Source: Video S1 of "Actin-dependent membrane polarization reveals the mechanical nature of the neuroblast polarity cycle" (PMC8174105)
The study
The authors image the plasma membrane of neuroblasts (asymmetrically dividing neural stem cells) and neighbouring cells in brain explants from third-instar Drosophila larvae.

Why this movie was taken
It is part of the basic description of the membrane in untreated neuroblasts. Membrane markers are expressed in the neuroblast lineage with worniu-GAL4: FP-farnesyl (lipid-anchored peptide), FP-PH (binds PI(4,5)P2) and FP-CD8 (transmembrane protein). The neuroblast is the large cell; its progeny are smaller. Grey level is marker signal. Each view is a maximum intensity projection of the full cell volume, from super-resolution spinning-disk (SoRa) sections 0.3 µm apart, and is rotated. The movie is expected to show different cells and markers in turn; the first is labelled GFP-farnesyl, the last frame has no label. This is rotation of still volumes, not time-lapse. No scale bar is visible.

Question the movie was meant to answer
What does the neuroblast membrane look like over the whole cell surface and where it meets progeny cells, and how do the markers compare?

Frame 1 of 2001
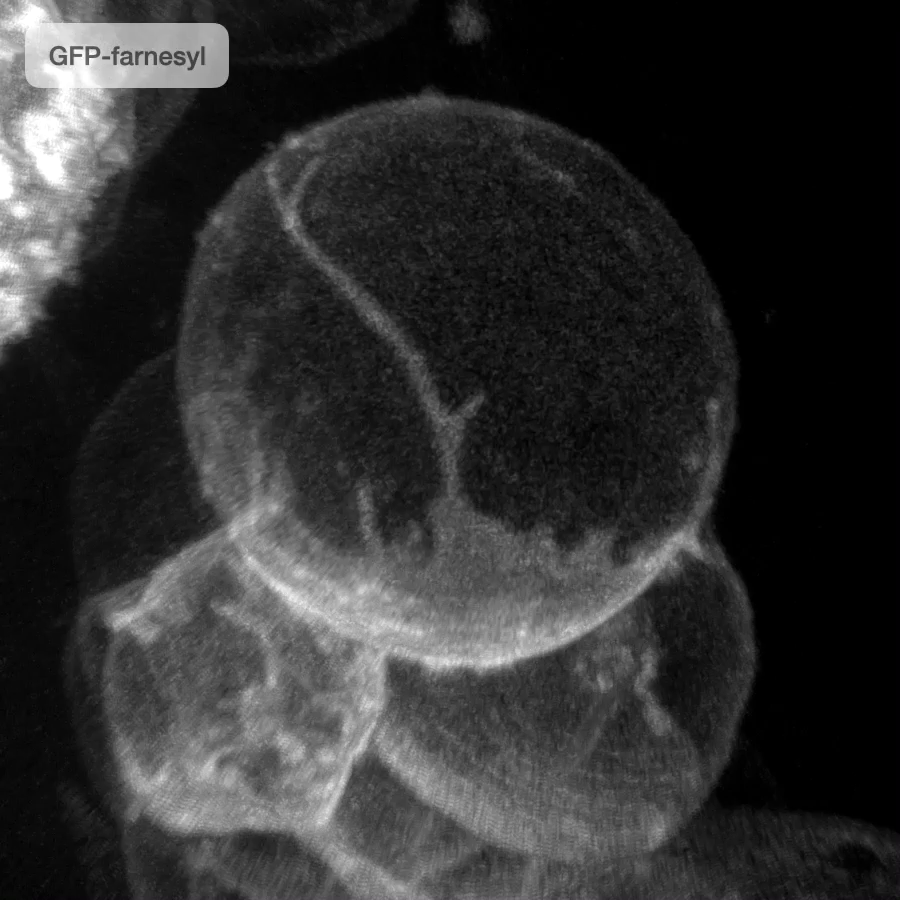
The neuroblast is a large neural stem cell in the larval brain that divides asymmetrically: it renews itself and buds off a small daughter from its basal side, so progeny stay clustered against it. Before division, Par proteins such as aPKC gather at the apical pole and fate determinants at the basal pole, so membrane organization matters to how this cell works. Here GFP-farnesyl, anchored by lipid to the inner leaflet, reports where plasma membrane lies, and the rotating volume asks whether that membrane is smooth and even.

It is not. The neuroblast is nearly spherical, but a long, branching ridge of membrane runs from near its free pole toward the progeny, with shorter ones beside it. These are probably folds or thin protrusions holding extra membrane, although a process from a neighbour is possible until rotation shows which surface they lie on. Marker is strongest where the neuroblast meets the smaller cells, presumably its progeny. Two labelled membranes lie together there, which could account for much of the brightness, but the band's ragged, finger-like edge suggests folded or overlapping membrane as well. The progeny carry convoluted ridges too. No cleavage furrow is visible, and a round outline alone cannot establish the cell-cycle stage.

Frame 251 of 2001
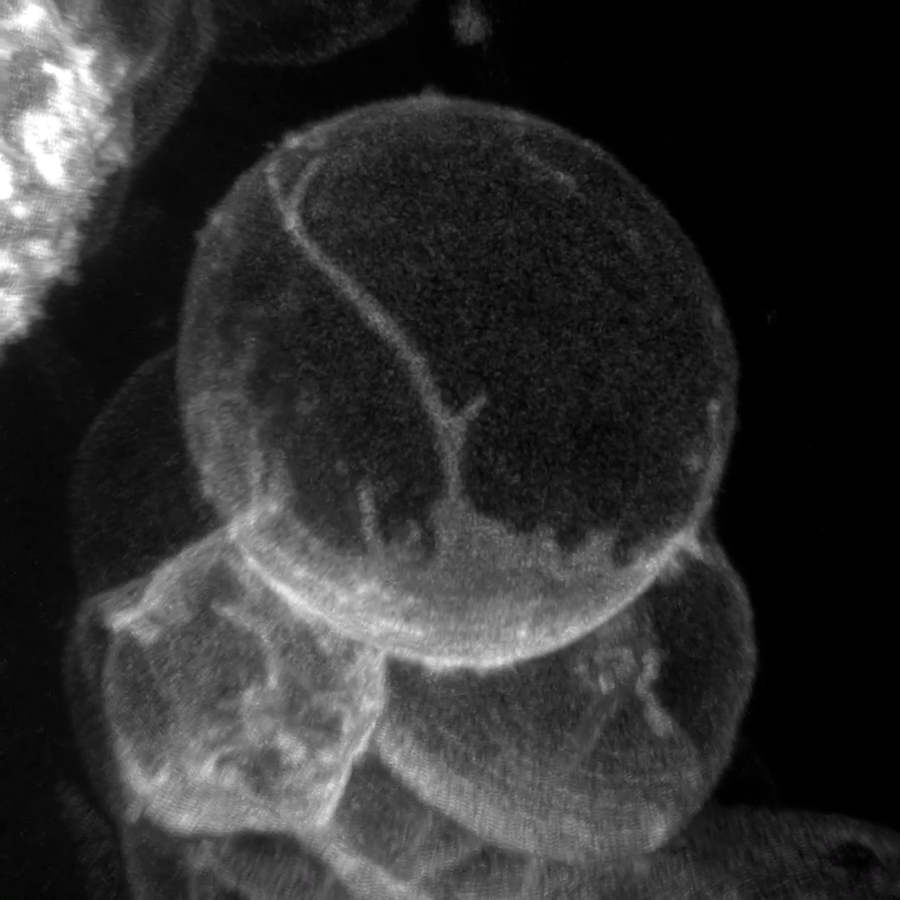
The neuroblast itself did not change: this is one still volume swung one way, then the other, and returned to its opening view. The swing does show where the membrane structures lie. The long ridge bends with the cell's curvature when turned toward the flank and straightens when turned more face-on, so it runs along the cell surface rather than crossing the interior. At one extreme its forked outer end reaches the outline directly beside the strongly labelled neighbour and overlaps it in projection. At the other, both prongs end on dim neuroblast membrane, well clear of that cell, which makes a process from the neighbour unlikely. Its other end stays joined to the membrane at the progeny contact, so it could be a fold of the neuroblast or a thin extension from a daughter; in this swing it never stands clear in profile to settle this.

The contact membrane remains a broad, ragged-edged sheet wrapping the progeny-facing side at every angle, so it is not just a thin rim seen edge-on. Marker-rich membrane also extends partway up one flank, while most of the free surface stays dim, apart from tiny bumps along its outline. Membrane is therefore unevenly arranged, but two apposed labelled membranes could still explain much of the contact brightness.

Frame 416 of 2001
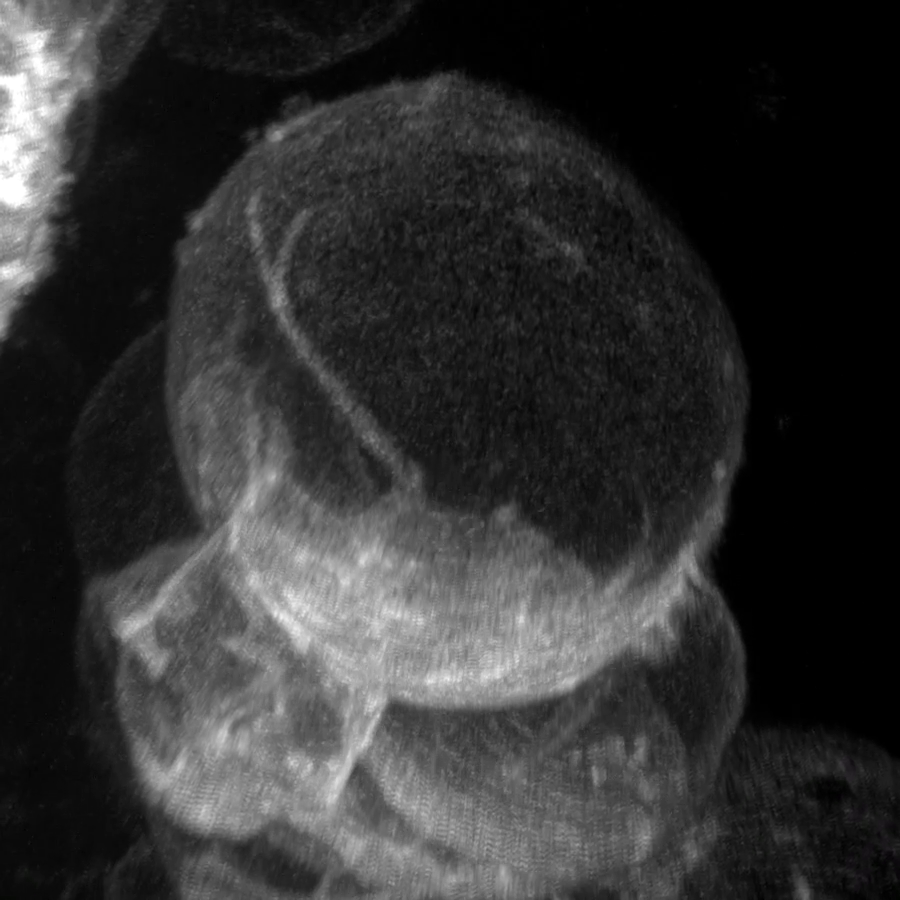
The neuroblast is unchanged in the same still volume, now nodded about a second axis, so nothing here is growth. In this view it looks taller than wide, but steep tilt and poorer depth resolution probably explain that, rather than elongation for division.

The new angles separate membrane on opposite faces of the cell. With the progeny contact turned more face-on, the long ridge and a shorter neighbour rose from a single marker-rich sheet with a scalloped edge. Tilted the other way, the base of the ridge slides toward the progeny and is lost against bright membrane, while another contact edge with two small peaks moves the opposite way. That edge therefore probably belongs to the contact on the cell's other face, seen through the dim neuroblast. With the free pole turned toward us, both prongs of the fork end on dim membrane, touching no other cell. Where the forked end met the outline it made a small outward peak, which favours a raised structure over an inward furrow.

Both faces thus have a marker-rich contact with an uneven edge. Whether the ridges are folds of the neuroblast or thin daughter extensions remains open with one shared marker.

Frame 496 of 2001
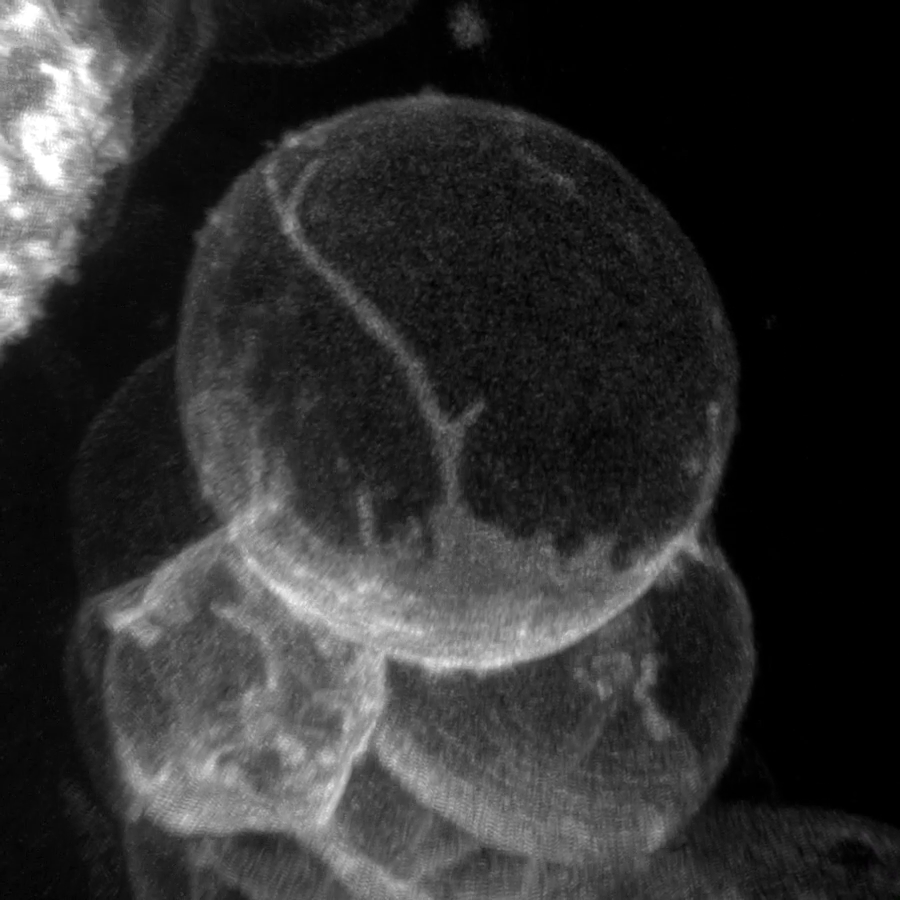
The neuroblast's membrane is unchanged; the same still volume tilted slightly further, paused, and came back almost to its opening view. Its outline is round again, which supports reading the earlier tall shape as an effect of tilt rather than elongation.

The return shows that the long ridge really does join the contact membrane. As the contact edge on the other face sank toward the progeny, the stalk of the ridge slid clear of it the opposite way and again broadened without a break into the marker-rich sheet on its own face. Just above that base sits a short side branch. This branch and the outer fork both open away from the progeny, as expected of a structure extending from the contact, but a still volume cannot show growth direction, and a branching neuroblast fold also fits.

Free of overlap, this face's sheet edge breaks into short, finger-like ridges, so the long ridge is one of a series along the contact. One daughter also bears a tightly winding ridge cluster, so elaborate membrane is not confined to the neuroblast.

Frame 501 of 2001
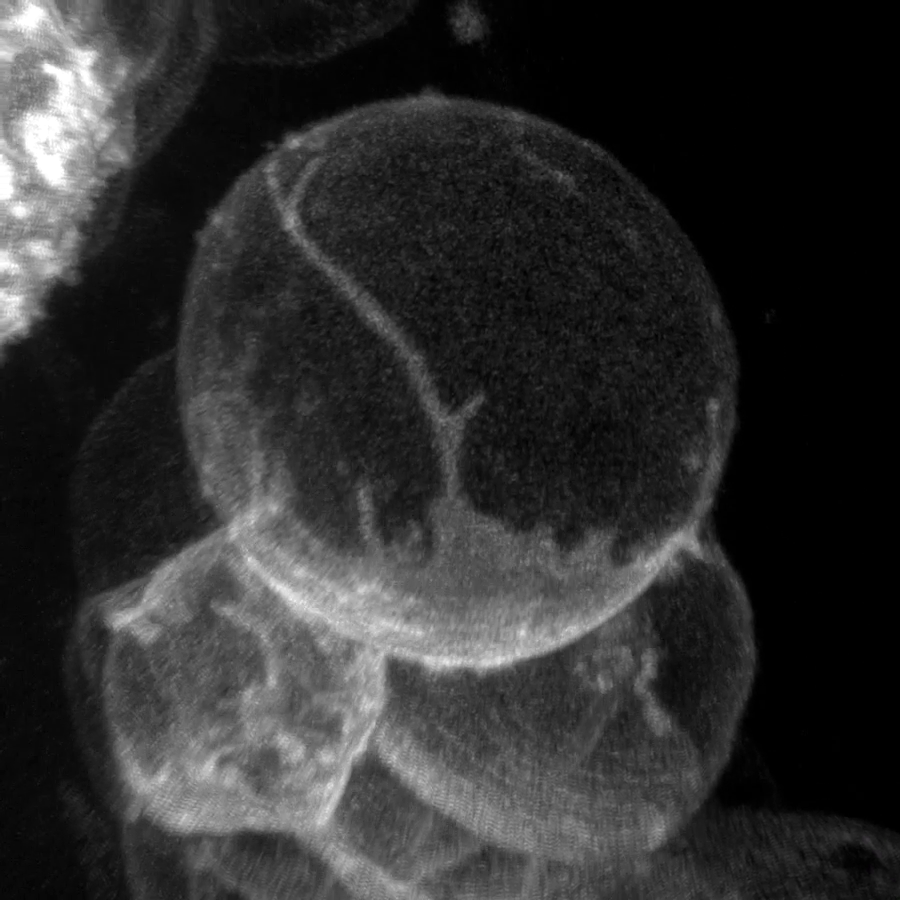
The neuroblast did not change: the same still volume has tilted only slightly further, back to its opening view, so no membrane grew, retracted or flowed.

The small tilt does help place the membrane structures. The stalk of the long ridge, its side branch and the finger-like edge of the contact sheet shift together, slightly away from the progeny, while the outer fork moves about half as far and the cell outline hardly at all. That is expected if they share one curved face of the neuroblast, because points near the outline move least when a sphere tilts. The fingers therefore probably belong to the same surface as the ridge, rather than being far-side membrane showing through, and the sheet and ridge look like one connected membrane system. A shared surface does not say whose membrane it is: neuroblast folds and thin daughter extensions pressed against the neuroblast would shift alike.

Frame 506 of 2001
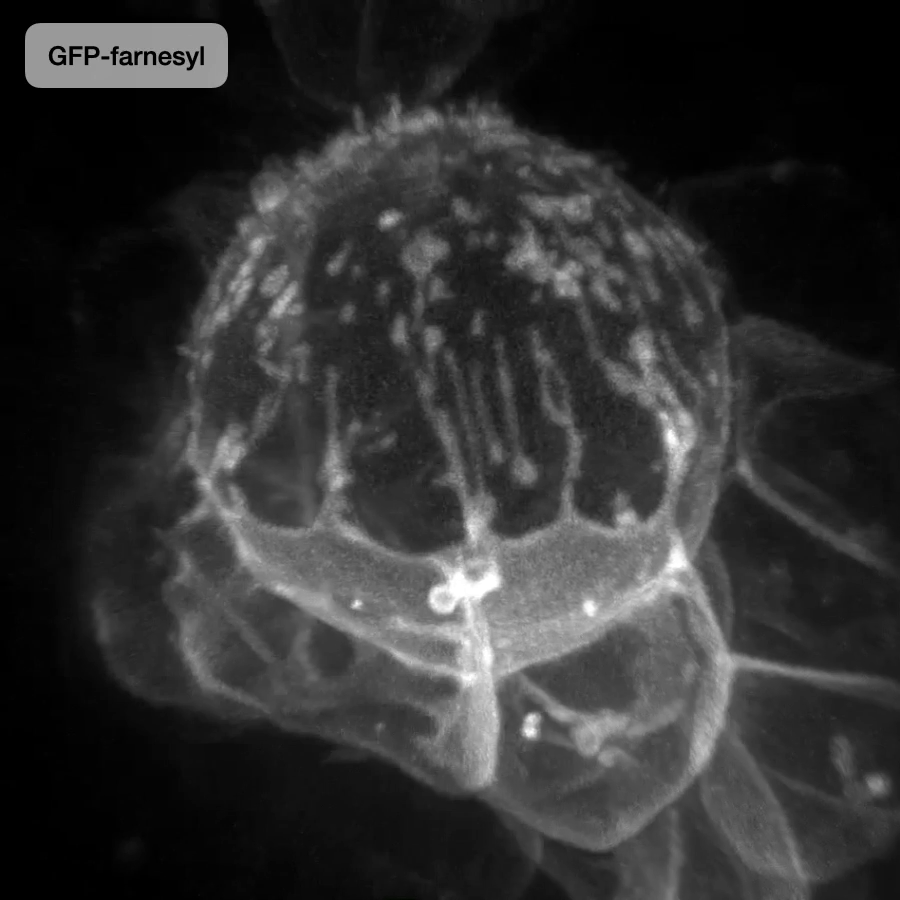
This is a different neuroblast, also labelled GFP-farnesyl, so the sudden contrast reflects variation between cells, not membrane remodelling. Its membrane is far more elaborate: the free surface that was mostly dim in the first cell here carries dense patches and short rods, concentrated away from the progeny. At the outline they project outward as stubby, microvillus-like protrusions, so at least some are raised membrane rather than marker clustered in a flat sheet. This side is probably the apical one, but no polarity marker confirms that. A different cell-cycle stage could explain the contrast between cells: in other live imaging, short apical protrusions form in mitotic neuroblasts and are lost after anaphase begins (PMC10331462). Neither cell's stage is known here.

The contact with progeny is again a marker-rich sheet, now with a sharp edge of concave arcs. Ridges rise from the points between arcs and run toward the free pole, as if membrane were drawn out under tension. The central ridge lines up with the border between two daughters, but other ridges rise where no such border lies below, so the alignment says little about whose membrane they are. The bright rounded bodies at that junction could be vesicles or division remnants.

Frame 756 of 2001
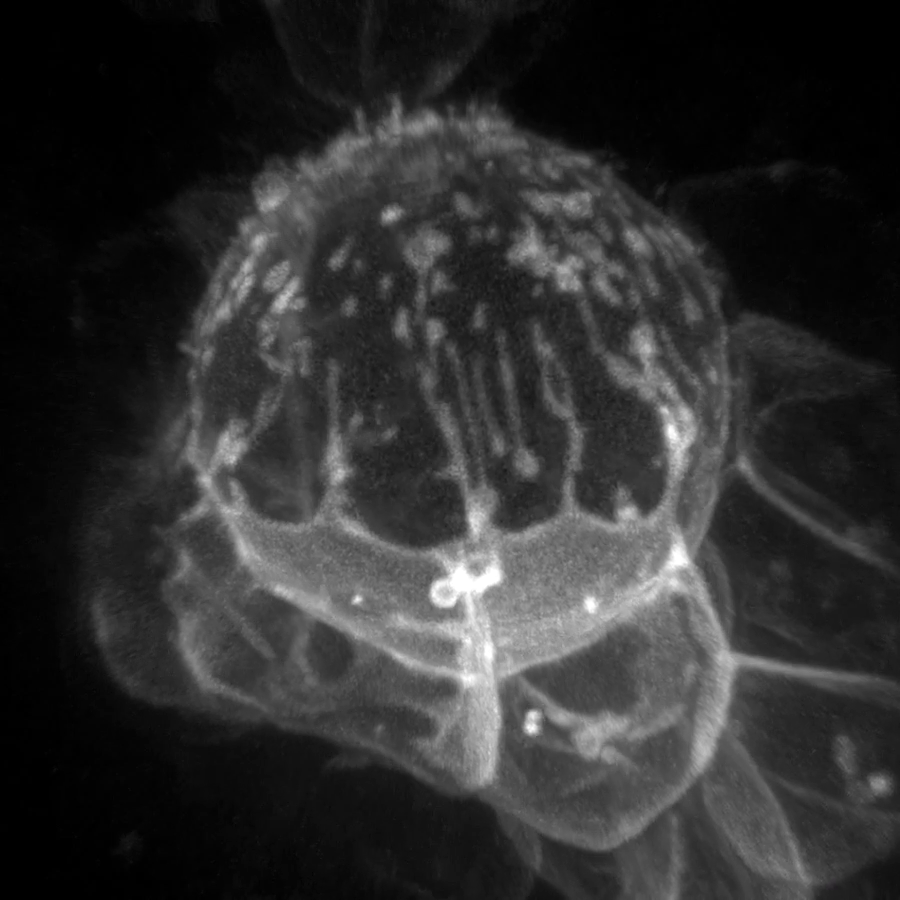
The neuroblast did not change; the same still volume swung one way, then the other, and returned, and its round outline shows no cleavage furrow on either side.

The daughters' arrangement is now clear. The narrow border between two of them opens into a broad, flat sheet when turned, so it is a wall of apposed daughter membranes meeting the neuroblast. At its widest, this wall is still about one and a half times as bright as the neuroblast contact, although it is probably not seen fully face-on; both are fairly smooth. Two daughter membranes may carry more marker than one daughter membrane lying against the neuroblast, whose free membrane is dim. Doubled membrane could therefore explain most of the contact's brightness in this cell, without folding. The rounded bodies stay at the three-cell junction from every angle, and one looks hollow, so a vesicle is plausible.

The scalloped edge and its ridges continue around both flanks, and patches cover much of the visible free surface, so neither is confined to one face of the cell.

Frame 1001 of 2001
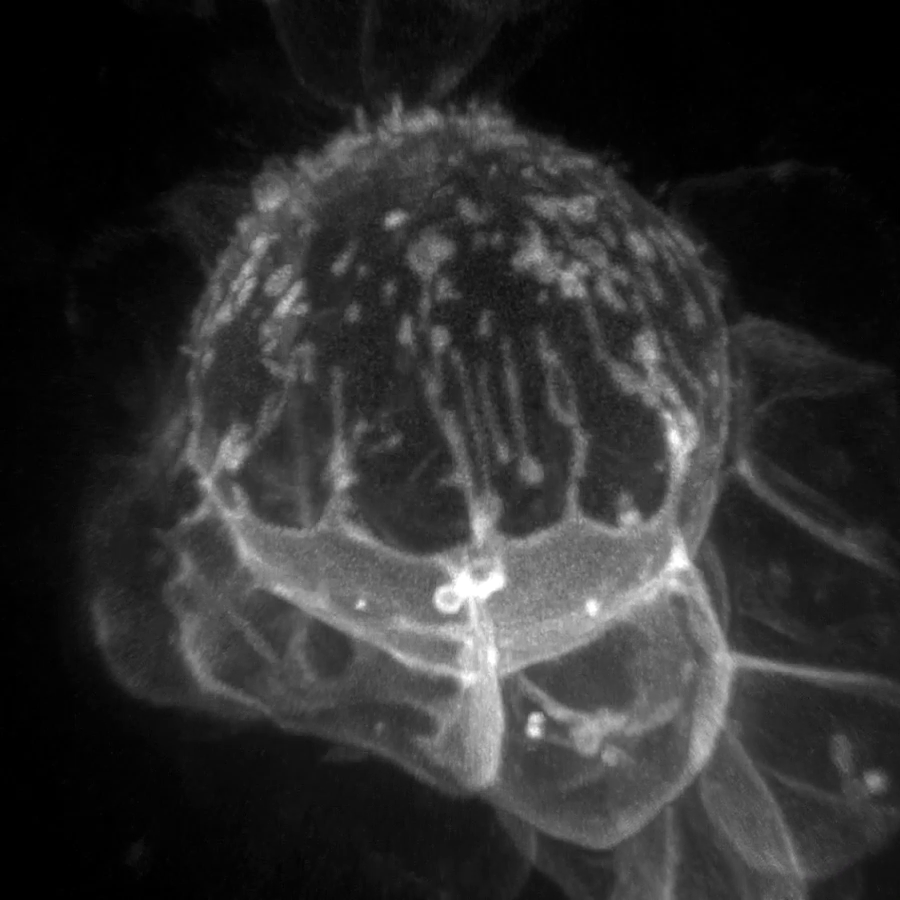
The neuroblast and its daughters did not change: the same still volume nodded one way, then the other, and came back almost to its earlier view. Ridges, patches and rounded bodies all returned to their places, so this interval records no membrane movement.

The nod does help place the small bright bodies. Face-on, several lie over the contact sheet, but when the sheet is turned nearly edge-on they fall at its rim or beyond it, on the progeny side, one of them deep within a daughter. They are therefore probably vesicles in the daughters, not thickened spots of neuroblast membrane. The cluster at the three-cell junction also lies mostly on that side.

Nearly edge-on, the contact between the flanks narrows to a smooth, curved band without large folds, which supports two apposed membranes cupping the neuroblast's base as the main source of its brightness. At the steepest tilt, contact membrane from the other face rises above that band, and long, fine strands climb from it toward the free pole, so ridges leave the contact on both faces. Surface newly turned into view beyond the free pole carries fewer patches, some hook-shaped, so the patches may not form an even apical cap, though depth blur could hide small ones. The fine parallel lines seen face-on are probably traces of the optical sections, not cytoskeleton.

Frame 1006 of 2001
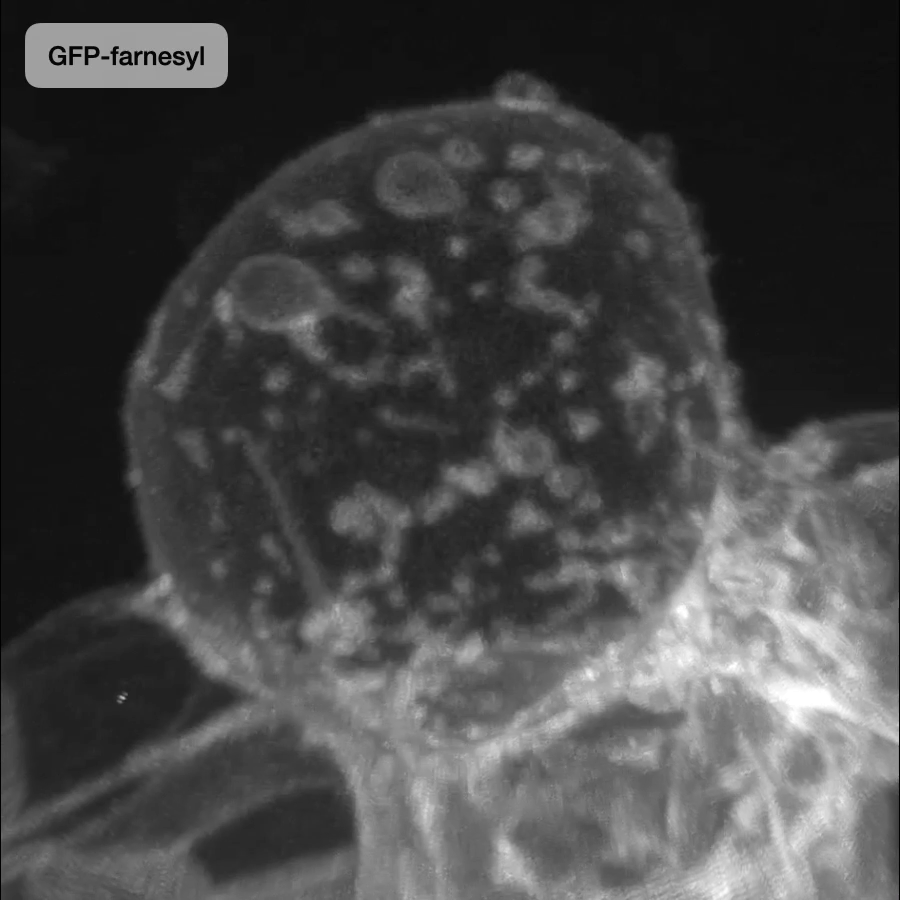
This is a third neuroblast, also labelled GFP-farnesyl, so the change shows variation between cells, not remodelling. Its free membrane is again uneven, but arranged differently: instead of many ridges rising from a scalloped contact, it carries irregular patches, curved strands, a few thin straight ridges and smooth discs. One ridge runs down to a patch near the progeny.

Patches reach from the free pole almost to the contact, so the concentration away from progeny in the second cell is not a general rule. A rounded cap bulges from the outline, with a brighter line at its base where the cell surface continues. The larger discs could be similar blebs seen face-on, meaning pockets of membrane pushed off the cortex, but vesicles just beneath the surface would look alike until rotation shows them in profile.

The contact is a bright, curved border beside crowded, convoluted progeny membranes, whose overlap may explain much of the signal there. Several short ridges lie just inside it. No clear cleavage furrow is visible, and cell-cycle stage remains unknown.

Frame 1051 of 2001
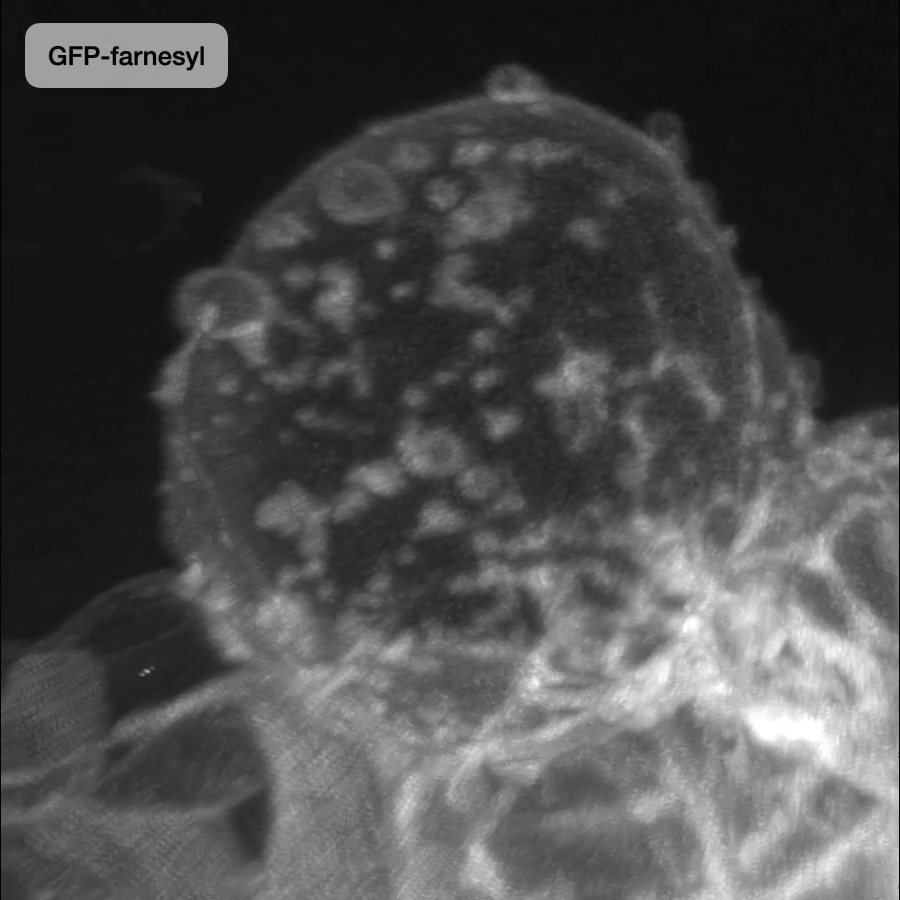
The third neuroblast did not change; its fixed volume turned in one direction, and that settles a question I left open. The larger of the discs nearest the flank has reached the outline, where it projects as a rounded dome with a dim interior. It is therefore an outward pocket of membrane, not a vesicle beneath the surface. A bleb, where pressure pushes membrane off the actin cortex, is a good candidate, but a vesicle stuck to the outside would look similar, and no cortex marker is present. Marker-rich patches sit at its base. The other large disc is still face-on, so it remains unresolved.

The long straight ridge swung to the flank and now nearly follows the outline, so it lies on the cell surface. On the opposite flank, branching strands came into view near the progeny. The bright progeny mass opened into separate strands around dim spaces, probably borders of several daughters, so stacked membranes explain much of its brightness.

